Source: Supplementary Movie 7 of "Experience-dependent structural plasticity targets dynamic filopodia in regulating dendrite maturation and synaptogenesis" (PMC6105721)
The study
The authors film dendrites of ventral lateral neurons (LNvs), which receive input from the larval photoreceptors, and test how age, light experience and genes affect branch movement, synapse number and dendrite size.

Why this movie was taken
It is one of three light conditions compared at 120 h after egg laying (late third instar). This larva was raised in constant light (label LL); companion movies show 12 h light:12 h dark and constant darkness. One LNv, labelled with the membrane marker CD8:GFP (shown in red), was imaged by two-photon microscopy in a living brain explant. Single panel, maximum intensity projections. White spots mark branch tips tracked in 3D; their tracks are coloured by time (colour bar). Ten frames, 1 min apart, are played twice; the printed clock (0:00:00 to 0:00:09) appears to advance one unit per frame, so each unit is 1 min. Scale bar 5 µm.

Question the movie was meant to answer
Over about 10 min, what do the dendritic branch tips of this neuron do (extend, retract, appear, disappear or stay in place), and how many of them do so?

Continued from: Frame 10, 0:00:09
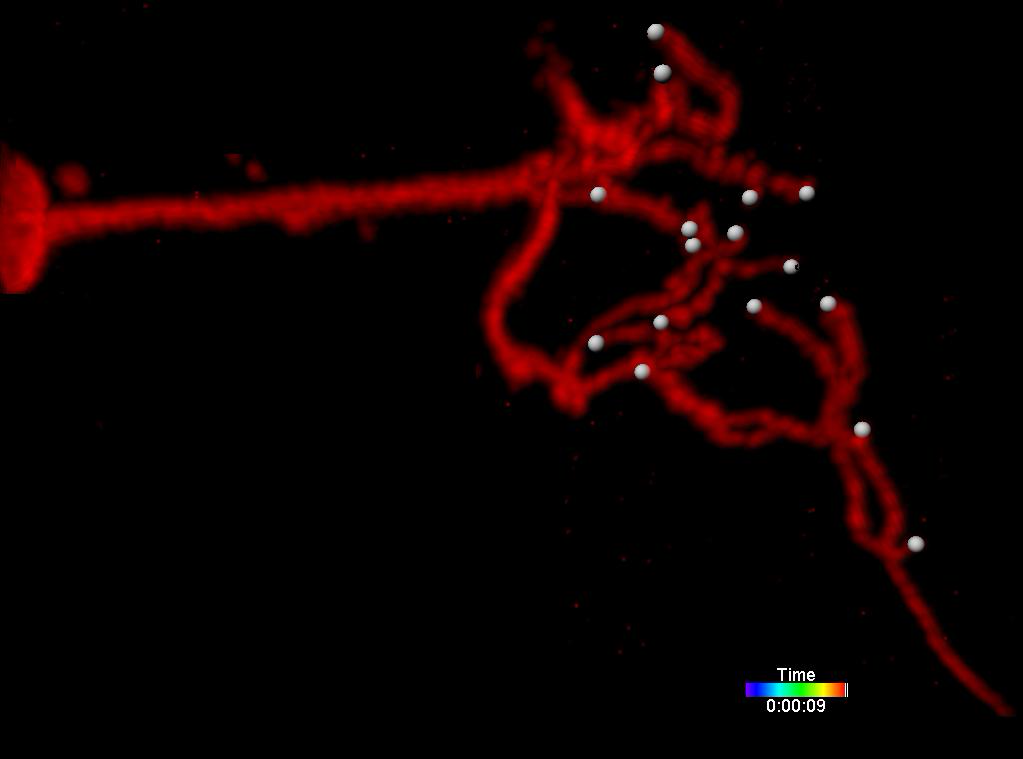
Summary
This larval clock neuron receives photoreceptor input on a compact dendrite at the end of a smooth neurite. In younger circuits, actin-driven terminal branches explore for partners, and contacts tend to stabilise them. Here, in a late third-instar larva raised in constant light, which chronically raises synaptic input to these neurons (PMC8065144), that exploration was nearly absent. All 16 marked terminals visible at 0:00:00 were still present at 0:00:09, with none added. A tip's median step was about 0.1 µm per minute, the largest 0.36 µm, and many steps reversed: the middle pair separated by 0:00:02 and had closed again by 0:00:09, and the slender side twig wavered between 0:00:05 and 0:00:09. Steps also tended to share one direction across tips on differently oriented branches, which points to placement error or shared drift more than to growth.

The stillness is not the method's: in the companion neurons of the same age raised in light–dark cycles or constant darkness, many tracked tips cover more than 0.5 µm in one minute and some over 1 µm. Synapses or a stable cytoskeleton may hold the terminals here, but neither was labelled.

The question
All 16 marked tips stayed essentially in place: none appeared, none disappeared, and none convincingly extended or retracted. Frames 0:00:00, 0:00:05 and 0:00:09 show this best. The uppermost tip is the one possible slow retraction, about 0.4 µm toward its branch base, in two steps at 0:00:04 and 0:00:09. Its neighbour moved the same way, sideways to its own branch, and the branches beneath both drifted about 0.2 µm in that direction, so shared local drift is likelier.

The movie answers the question clearly for large movements of marked tips, but only partly overall. Projection hides motion in depth and sub-resolution changes are uncertain. The faint process at the arbor's entrance was not tracked: its dim end came and went by 1–1.5 µm without a trend while its brighter base kept its length, so focus or fading is likely but a moving tip is not excluded. If the companion neurons are typical, age alone would not explain the stillness, but one neuron per condition cannot establish an effect of constant light.

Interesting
First, the soma and proximal neurite drift by nearly 1 µm, mostly between 0:00:03 and 0:00:06, while branches near the entrance stay put and the outer arbor and probable axon shift 0.2–0.35 µm the other way before partly returning. The explant may be turning and stretching slightly, or the neuropil may hold the dendrite more firmly than the cortex holds the soma; if the frames were aligned on the arbor, its stillness would be partly imposed. I am fairly sure of the drift, much less of its cause. Co-labelling glia and neighbouring neurites, or cutting the neurite with a laser, would test whether the surrounding tissue moves too.

Second, near the probable axon, two strands run side by side and rejoin in projection, keeping this arrangement throughout. They could be bundled sister branches or branches stacked in depth. The persistence is clear, the contact is not. Expansion or electron microscopy would resolve it.

Third, small membrane profiles sit beside the neurite. The one next to the soma drifts with the soma almost exactly, so it belongs to that cell or its surrounding tissue. Fainter ones flicker in and out, for example at 0:00:01, 0:00:04, 0:00:07 and 0:00:09, and some look cut off straight, as if at the edge of the imaged depth. They could be shed membrane, thin protrusions with undetected necks, or noise; my confidence is low. Faster imaging with a second membrane marker and a glial label would show whether they connect to the neuron or are taken up by glia.

